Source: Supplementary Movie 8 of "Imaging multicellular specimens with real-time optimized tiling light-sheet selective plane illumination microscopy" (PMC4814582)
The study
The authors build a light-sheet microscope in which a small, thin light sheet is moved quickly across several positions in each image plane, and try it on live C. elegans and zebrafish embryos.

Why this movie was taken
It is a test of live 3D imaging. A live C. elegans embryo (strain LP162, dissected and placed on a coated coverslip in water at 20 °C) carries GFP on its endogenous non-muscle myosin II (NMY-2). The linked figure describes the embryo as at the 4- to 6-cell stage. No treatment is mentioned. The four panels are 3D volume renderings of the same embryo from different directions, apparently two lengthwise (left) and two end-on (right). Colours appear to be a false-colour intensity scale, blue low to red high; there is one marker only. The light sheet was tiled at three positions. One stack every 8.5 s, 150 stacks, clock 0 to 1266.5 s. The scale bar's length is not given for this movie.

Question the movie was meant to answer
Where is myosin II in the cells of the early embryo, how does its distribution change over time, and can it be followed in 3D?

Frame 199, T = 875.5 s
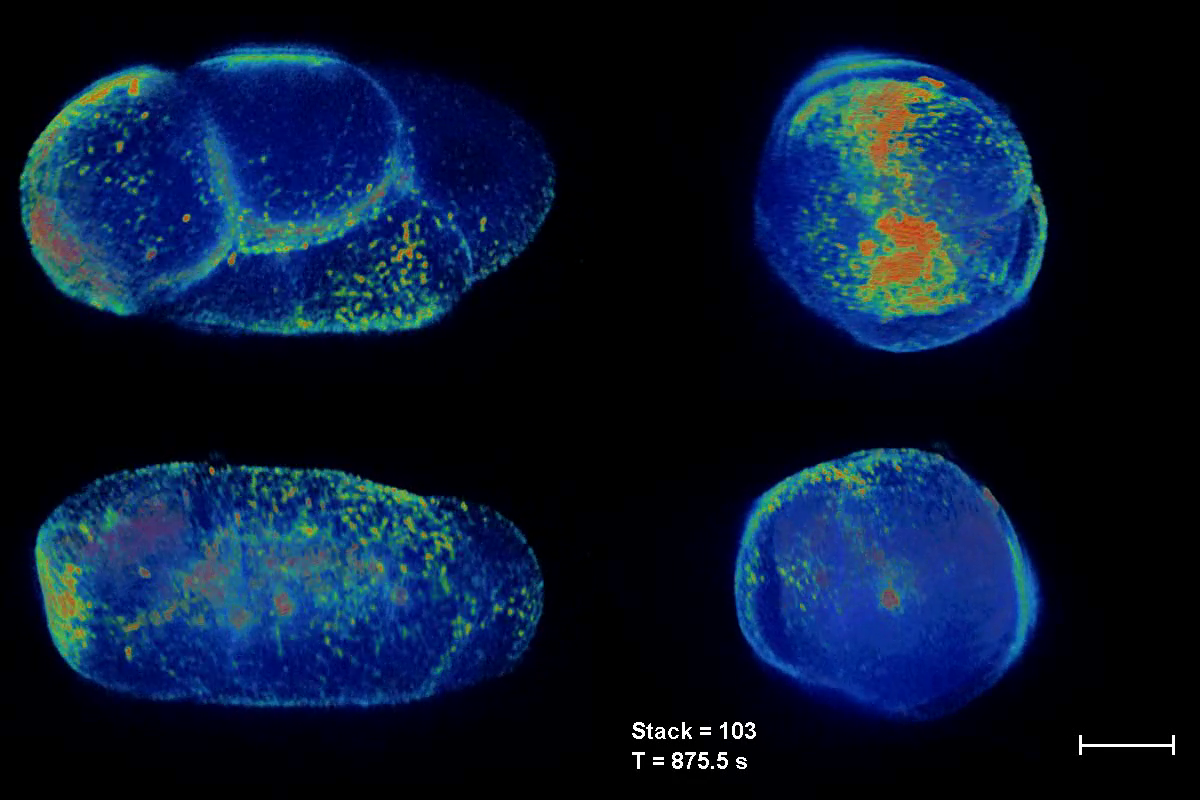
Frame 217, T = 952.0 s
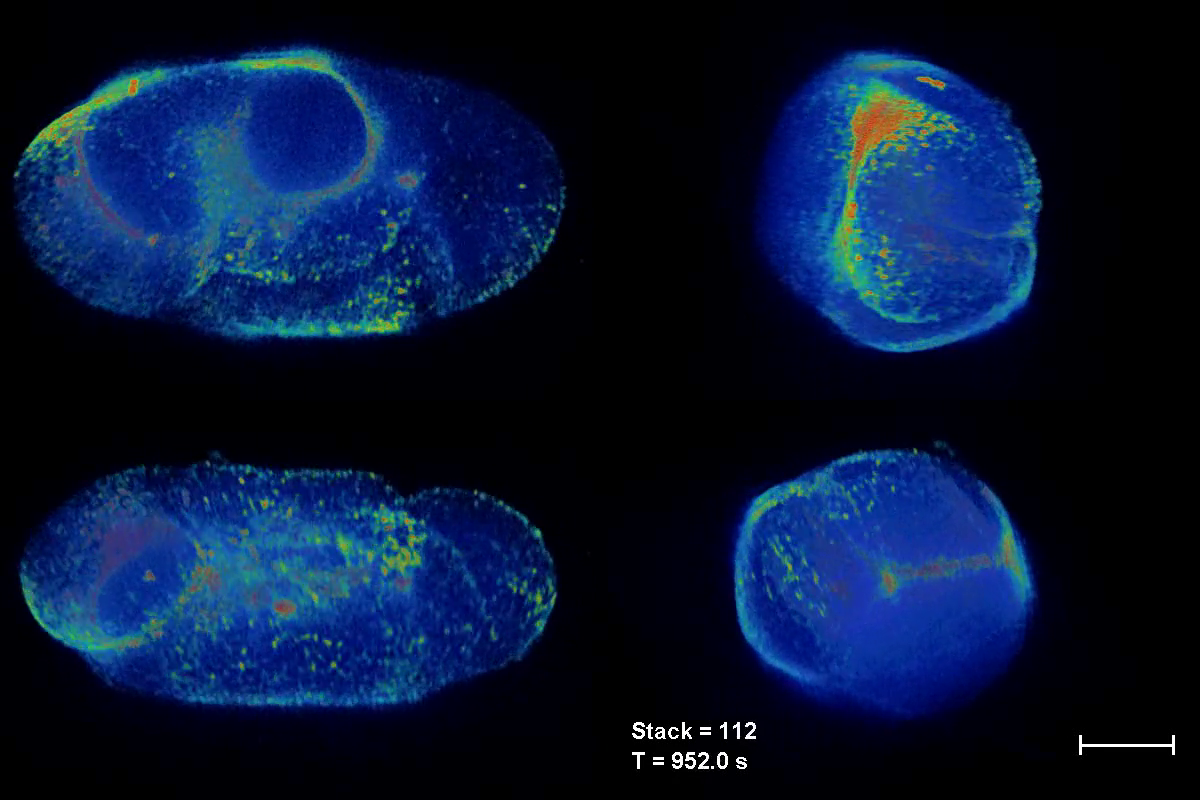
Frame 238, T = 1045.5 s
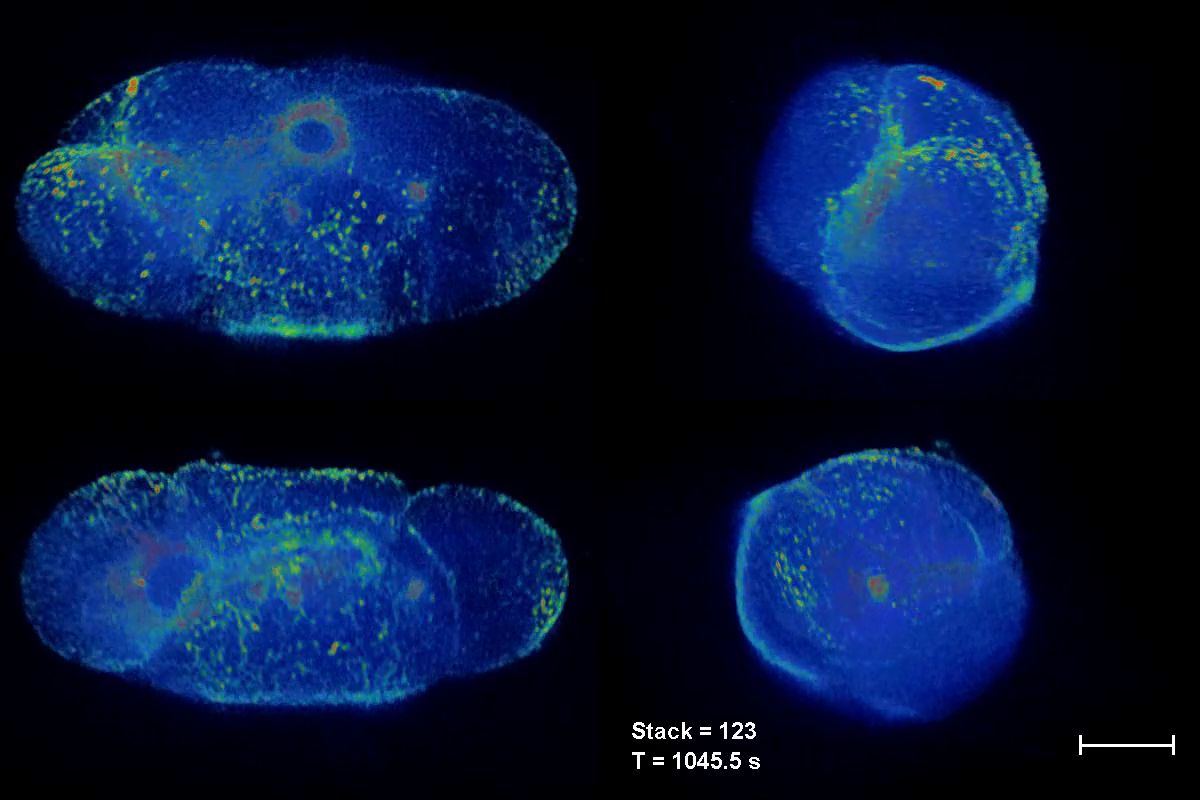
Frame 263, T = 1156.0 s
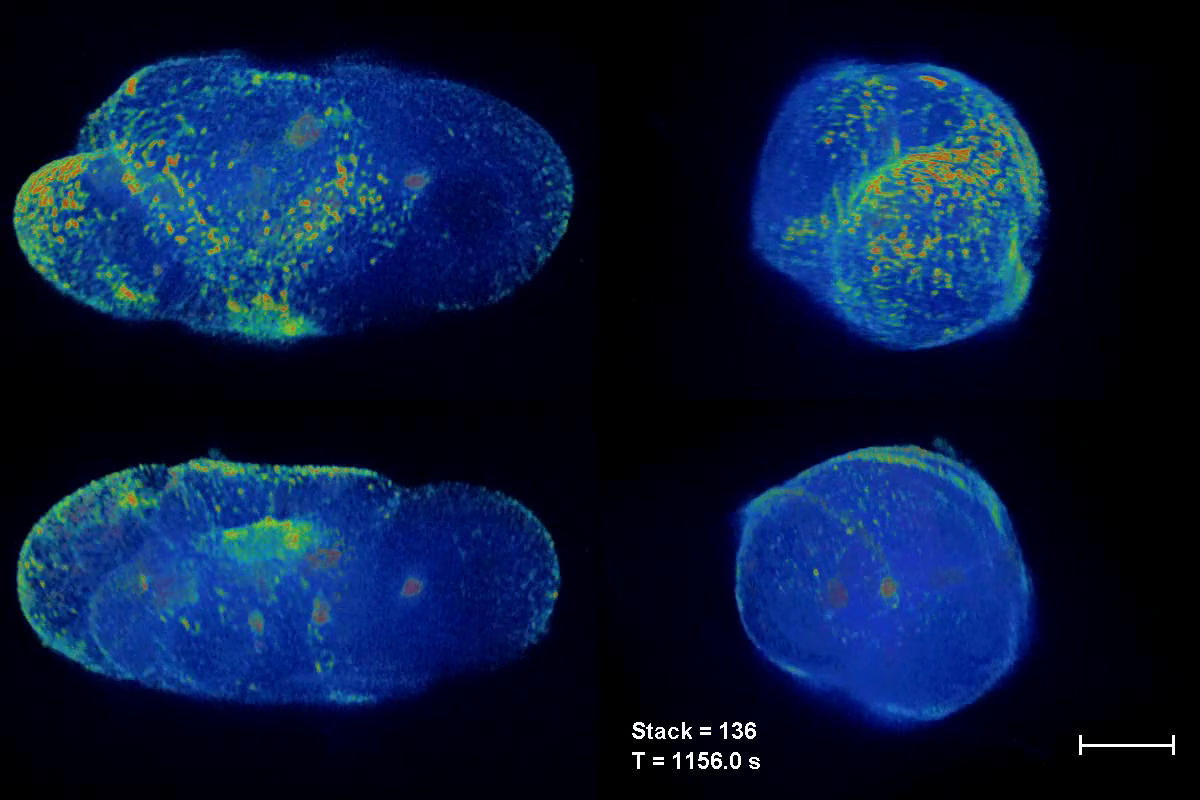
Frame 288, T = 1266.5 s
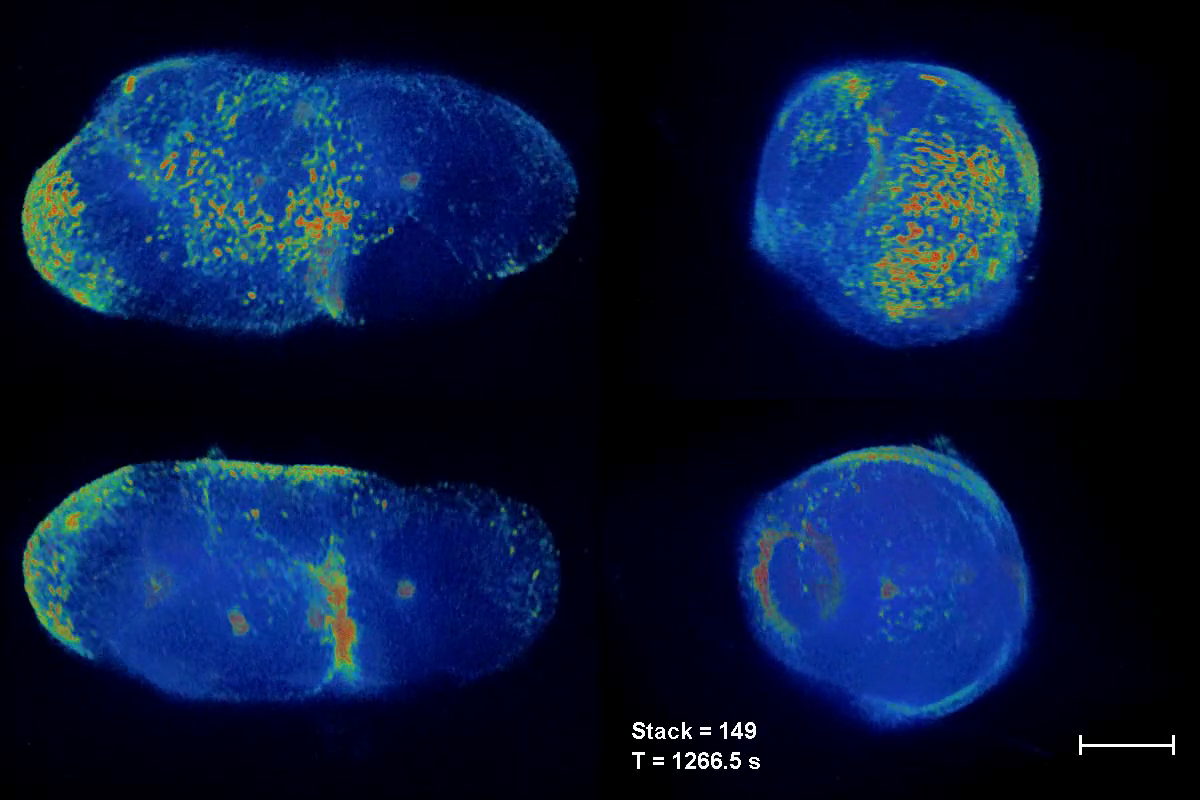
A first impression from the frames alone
A neighbour's cortex gathers myosin directly over the EMS furrow. Seen: as EMS assembles its belt (about 1156-1207 s) and constricts, foci in what appears to be the neighbouring ABp daughter fuse into a dense cluster. The cluster sits where the EMS belt meets that daughter, and by 1266.5 s it is the densest part of that cell's face. A second cluster further forward disperses instead. Known: the AB daughters are in their post-division pulsing phase, so foci are expected, but not this location. Inference: the ingressing furrow may pull on the neighbour through adhesion and trigger or drag in its myosin. Alternatively, the cluster may belong to the dorsal end of the EMS belt, or the overlap may be chance. The notes mention foci near EMS but not their match to the furrow.

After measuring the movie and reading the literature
Neighbour's myosin patch near a furrow: probably ordinary pulsing
In one worm embryo a cell next to the dividing EMS cell gathers myosin on its outer surface where it overlaps the division furrow in side view, but the patch comes and goes within a wider crescent, lies away from the traced furrow in depth, and resembles a myosin pattern already described for that cell.

The tests that could settle the cause (blocking EMS cytokinesis, reducing cadherin, a membrane marker, more embryos) cannot be run here. Everything below comes from one embryo and one EMS division.

When EMS divides near the end of the movie, the cell beside it carries bright myosin foci. The first reader saw them fuse over the EMS furrow and suggested that the furrow pulls on its neighbour.

The foci are real. From about 1165 s they thicken in the posterior-ventral part of the neighbour's face, about ninefold from 1156 to 1198.5 s. The view suggests that the cell is ABpl; this is inferred.

The patch is not lasting. In 13 stacks from 1164.5 s, the densest spot is near the upper end of the EMS belt in 8, including the last two, but anterior in 2 and mid-ventral in 3. The anterior patch does not simply disperse: it peaks again at 1232.5 s and fades only at the end. This looks like one arc of foci that brightens in different places, with the posterior site most often the brightest.

Timing gives a mixed answer. At 5 of 5 colour thresholds, posterior foci reach half their maximum before the EMS belt does, and they are declining when the belt is strongest. The anterior window follows the belt better at 5 of 5. Against this, EMS cortex on the imaged side is already active before or with the patch, so a response to early EMS contraction remains possible. Posterior-belt correlation ranges from 0.29 to 0.70 with threshold.

Depth argues against direct contact with the ring. In the end-on panel the patch maps to the outer rim, about 70-95 pixels (0.75-1 scale bar) from the nearest traced ring at the two times measured. The match between panels is approximate. Sparse foci do lie between ring and rim late on.

The anterior cell's end face brightens over the same minutes with no furrow beneath it in that view, which fits a shared cell-cycle phase. The one earlier P1 division is a weak control: the ABp face stayed dark, but had almost no foci then.

The source paper does not report the event; its only figure of this embryo ends at 960.5 s, and Figs 3 and 4 show another strain. PMC6776615 describes ABpl myosin forming a ring, with faster flow from posterior and ventral contacts, and ABpl entering the EMS furrow. PMC8484649 also describes that entry.

The best reading is ABpl's known post-division cortical myosin, at about 0.75. What remains open is whether EMS division reinforces its posterior-ventral part.

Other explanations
1. EMS pulls on or triggers the neighbour's cortex by adhesion: about 0.18. For: 8 of 13 stacks near the belt end; early EMS activity before or with the patch; ABpl pushes a lamellipodium into the EMS groove; sparse foci between ring and rim at 1232-1266 s. Against: the patch leads the belt and has fallen by the time the belt is strongest; the anterior window follows the belt better at 5 of 5 thresholds; posterior foci are anticorrelated or uncorrelated with EMS's early patch (-0.48 to 0.03); depth gap.
2. The cluster is the dorsal end of the EMS belt seen through the neighbour: about 0.05. Against: saturated colour (few belt pixels to compare); hot pixels on the outer rim in the other lengthwise view at similar x; traced ring does not reach the rim. No membrane marker, so not settled.
3. Rendering, noise or repeated frames: about 0.02. Against: foci persist over many stacks and in two panels after repeats were removed.
Weak control: in the one earlier P1 division, the ABp face stayed at 0-0.002 while the P1 furrow window reached 0.18. ABp then had almost no foci, so this does not rule out a phase-dependent response.

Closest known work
PMC6776615 (opened), nearest: NMY-2::GFP in ABpl at the 6-8 cell stage. Same: foci build up 0-300 s after ABp cytokinesis into a ring-like structure, with faster flow from posterior and ventral contacts; ventral movement 'influenced by EMS cytokinesis'; the ABpl lamellipodium enters the EMS furrow. Differs: the passages read do not describe a patch at the EMS ring position. Its figures and videos were not viewed. Left as new: only whether the posterior-ventral part of the ring is reinforced while EMS divides.
PMC8484649 (opened): ABpl lamellipodium in the EMS cytokinesis groove and HMR-1 redistribution. Same cells and stage; no ABpl myosin patch in the passages read.
PMC7394549 (opened): chiral flows in dividing AB-lineage cells, not neighbours.
Founounou, Guillot and Herszterg 2013 (neighbour responses in epithelia) and Pohl and Bao 2010 are cited in PMC6776615; not opened.

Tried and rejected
Persistence of the patch: failed in 5 of 13 stacks. 'Posterior follows the belt least of three windows': dropped, since mid is lower at two of five thresholds; only anterior above posterior is stable. 'Foci precede EMS activity': narrowed to preceding the belt, because EMS's imaged-side patch is active before or with them. Automatic red box for the ring failed through text and corner pixels; replaced by column maxima and by eye on red-channel images, where some columns hit other spots. The peak finder locked onto a stationary bright spot at (131,91) in most stacks before 1164 s; the 13-stack count starts after that. Saturated-pixel test of the end-on ring found no ring pixels, so it was uninformative.

